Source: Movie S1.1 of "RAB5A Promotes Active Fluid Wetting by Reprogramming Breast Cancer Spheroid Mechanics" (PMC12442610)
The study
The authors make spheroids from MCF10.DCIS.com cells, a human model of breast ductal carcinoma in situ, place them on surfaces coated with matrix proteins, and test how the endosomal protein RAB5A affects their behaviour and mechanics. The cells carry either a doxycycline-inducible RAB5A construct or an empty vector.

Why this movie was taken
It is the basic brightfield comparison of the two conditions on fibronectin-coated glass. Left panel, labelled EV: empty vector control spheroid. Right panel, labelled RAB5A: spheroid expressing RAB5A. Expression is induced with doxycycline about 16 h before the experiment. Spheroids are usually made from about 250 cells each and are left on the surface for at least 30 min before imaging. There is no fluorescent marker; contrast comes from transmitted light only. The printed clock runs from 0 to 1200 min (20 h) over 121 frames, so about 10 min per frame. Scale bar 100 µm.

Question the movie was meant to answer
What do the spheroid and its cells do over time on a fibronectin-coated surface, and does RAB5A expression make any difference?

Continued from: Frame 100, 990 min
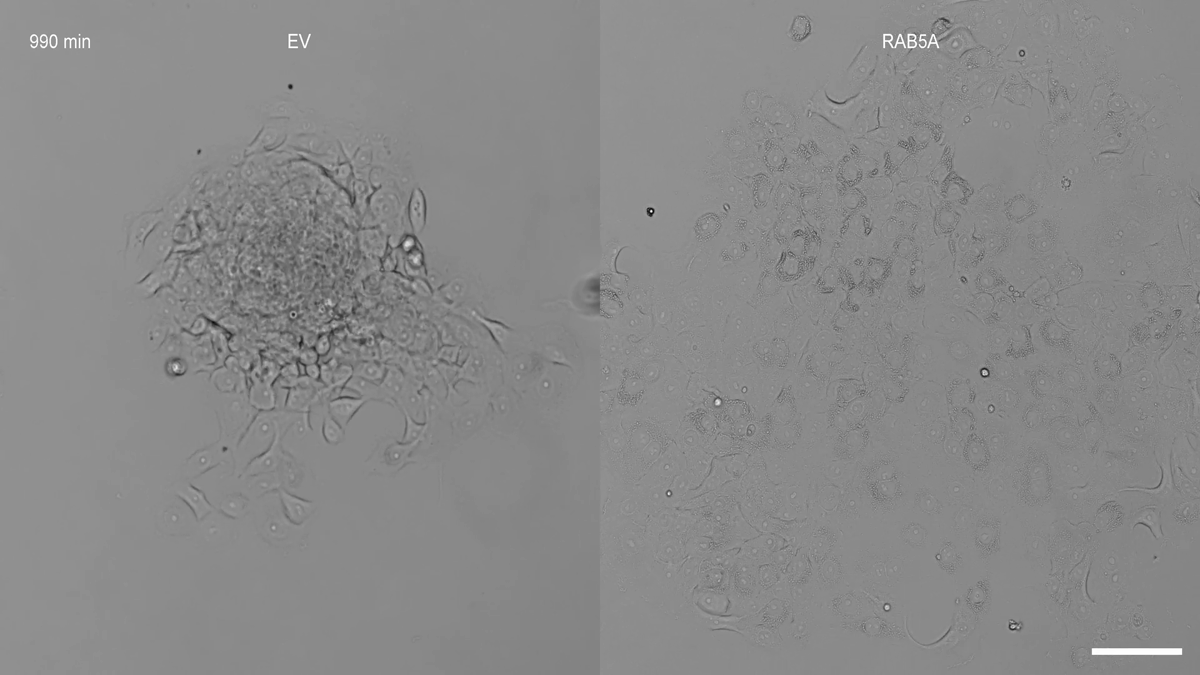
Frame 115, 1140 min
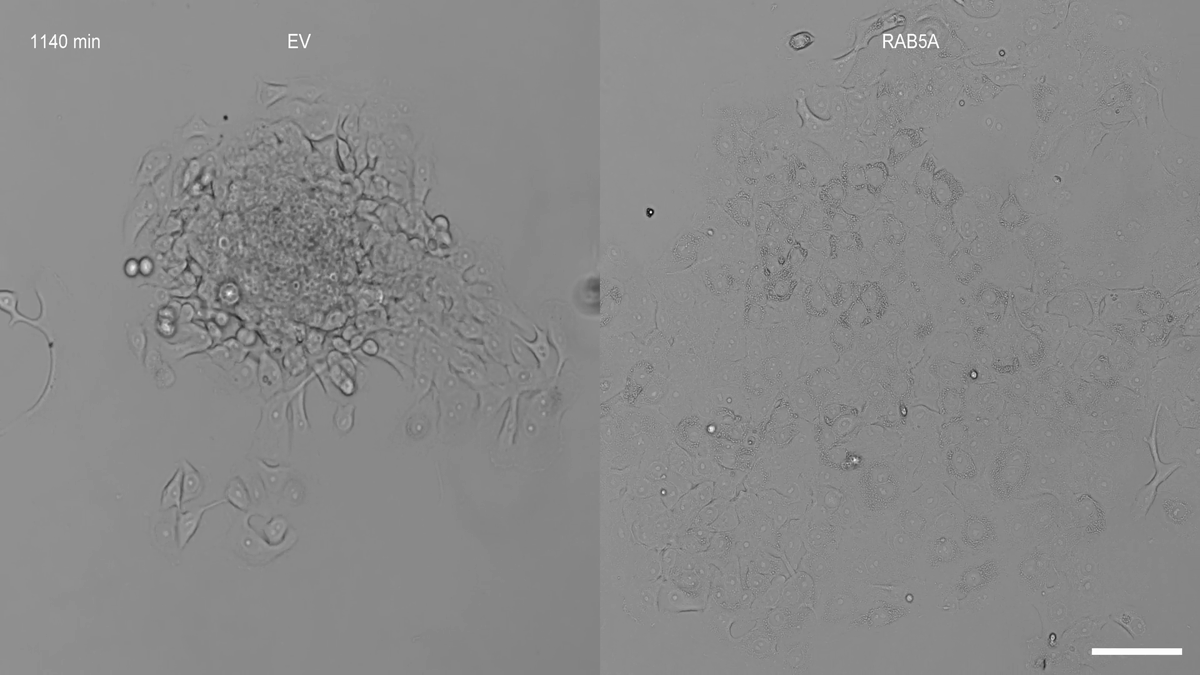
The control spheroid's cells are dividing at its edge, where there is room to round up. Below the core, a cell swells into a sphere by about 1040 min and is a tight bright pair by 1060 min. Pairs also form on the upper-left edge at 1090 min and on the right flank at 1130 min, and two rounded cells on the left flank at 1120 min are doublets by 1140 min. This sequence fits mitotic rounding and cytokinesis. At least five such events in 150 min make this the control's busiest period so far, yet they cannot account for most of the spreading.

The lower skirt's strands to the core give way around 1060 min, leaving a small island of cells, so traction has finally beaten the junctions there. The right flank instead stays connected, extending as a fan of flat, nucleated cells led by spindle cells, while the thick centre persists.

The RAB5A sheet's recoil slows to below 0.1 µm/min, a median of about 9 µm inward over the interval, so tension and the remaining adhesion are probably coming back into balance at a smaller area. A spindle cell stands apart at its lower right, and perinuclear granules persist. No clear divisions show there, but one spheroid cannot establish a difference.

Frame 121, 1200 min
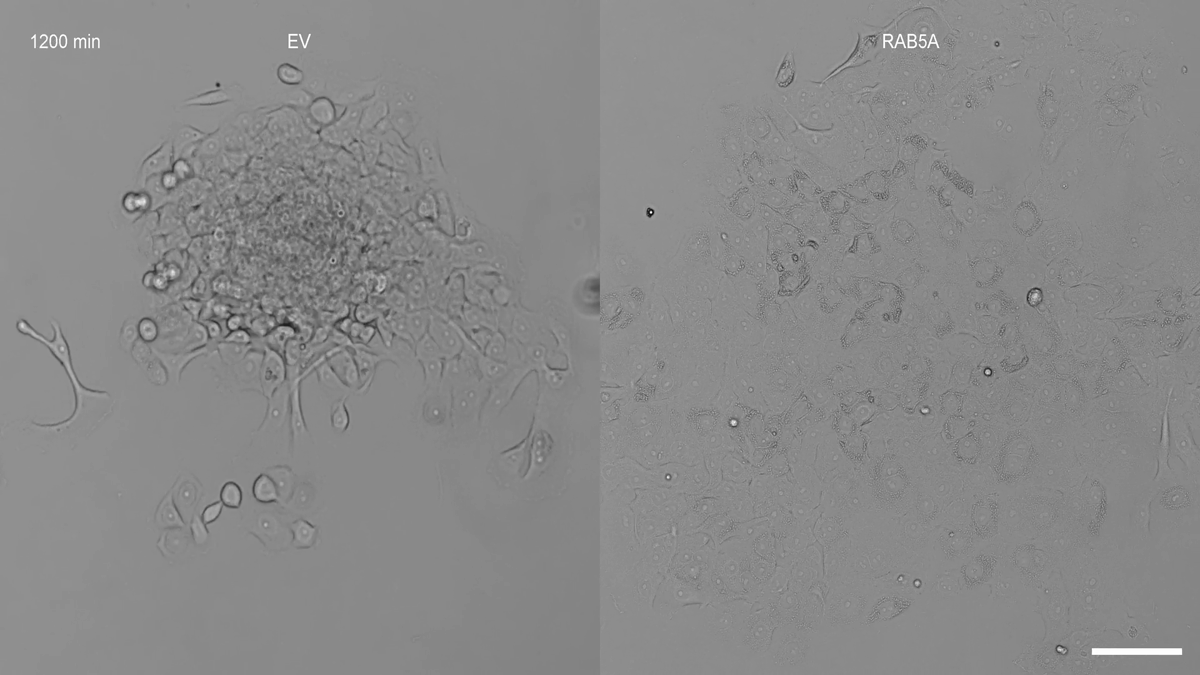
The control's rim cells keep dividing. On the upper-left flank two cells round up by about 1170 min and become pairs by 1190-1200 min, and a sphere over the core's lower-left edge splits by 1150 min and quickly loses its brightness. The timing fits cytokinesis. One earlier left-flank pair stays rounded for about an hour, so its daughters respread slowly. Several island cells also round late, but division and retraction cannot be told apart yet. The right-hand fan now frays too: its leading cells draw into thin strands, leaving a concave edge, so its connection is loosening.

The RAB5A layer still creeps inward slightly, with no renewed spreading. One interior cell turns granular and then rounds into a sphere by 1200 min, a first candidate for division, or for detachment.

At 20 h the control still holds a thick centre, whereas RAB5A lost its core by about 250 min, overshot and recoiled. This pair supports RAB5A promoting earlier, faster wetting and core recruitment, probably through adhesion-receptor traffic and easier neighbour exchange. However, the RAB5A ball started smaller and already attached, so replicates and molecular tests are needed.

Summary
Each spheroid behaves like a cohesive living droplet: junctions and cortical tension favour a ball, while integrin adhesion and lamellipodia pull cells onto fibronectin. Both start compact, the control about 150 by 170 µm, the RAB5A spheroid about 130 by 150 µm and already ringed by a faint lamella. RAB5A spreads visibly within 10-20 min, more than doubles its footprint by 60 min, and feeds core cells into a coherent sheet until almost no thick core remains at 250 min (about 415 by 470 µm). The sheet then grows mainly by flattening and outgrows the field by 540 min. Its rim tears from about 610 min, outward flow stops at 660-690 min, and the layer then recoils. Its tracked interior loses about a tenth of its area by 840 min and another fifth by 990 min, and recoil then slows. Probably tension in the overstretched layer exceeds its grip on fibronectin.

The control forms a skirt by 140-250 min, but its core empties slowly. Spindle-shaped cells point outward from about 540 min, the lower skirt tears from about 700 min, and an island separates around 1060 min. Probable divisions appear at its edge from about 210 min and are most frequent after 1040 min, yet a thick centre remains at 1200 min.

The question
Both spheroids wet fibronectin, moving from a ball toward a flat layer, but the RAB5A one does so earlier, faster and more completely, then partly dewets. The 0, 250 and 540 min frames show this best: both start as compact balls, then RAB5A is nearly a monolayer while the control is still compact; at 1200 min the control keeps its mound. A second fibronectin pair from the same study shows the same contrast, and its RAB5A sheet also stops expanding by about 900 min with at most slight recoil. For this pair the difference is clear, but the movie answers the question only partly. It shows one spheroid per condition, the RAB5A ball starts smaller and already attached, and its sheet leaves the field. Brightfield also cannot separate altered adhesion, cohesion or motility, so receptor traffic and easier neighbour exchange remain hypotheses.

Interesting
1. RAB5A cells carry dark granules around their nuclei, clear by 390 min and persistent to 1200 min; flat control cells lack such prominent rings. They could be enlarged endosomes, macropinosomes or lipid droplets. The pattern is fairly certain, its identity unknown. Test with EEA1, LAMP1, lipid dyes and dextran uptake.

2. RAB5A rim cells lie along the margin at 140-540 min, then the rim tears and the sheet recoils; control cells point outward. A contractile actin ring may hold the rim and store this tension. Actin-labelled RAB5A spheroids in the study's other movies do show a ring around the rim, though controls also have actin at their edge. Confidence is high for recoil, moderate for the ring, low for its role. Test with phospho-myosin staining, traction microscopy and laser cuts.

3. Probable divisions recur at the control's edge from about 210 min, with none clear in the RAB5A sheet. Crowded rim cells may simply be easier to see rounding, or overstretched RAB5A cells may cycle less. Confidence is low, because the thick core hides divisions. Test with FUCCI, H2B imaging and EdU across replicates.

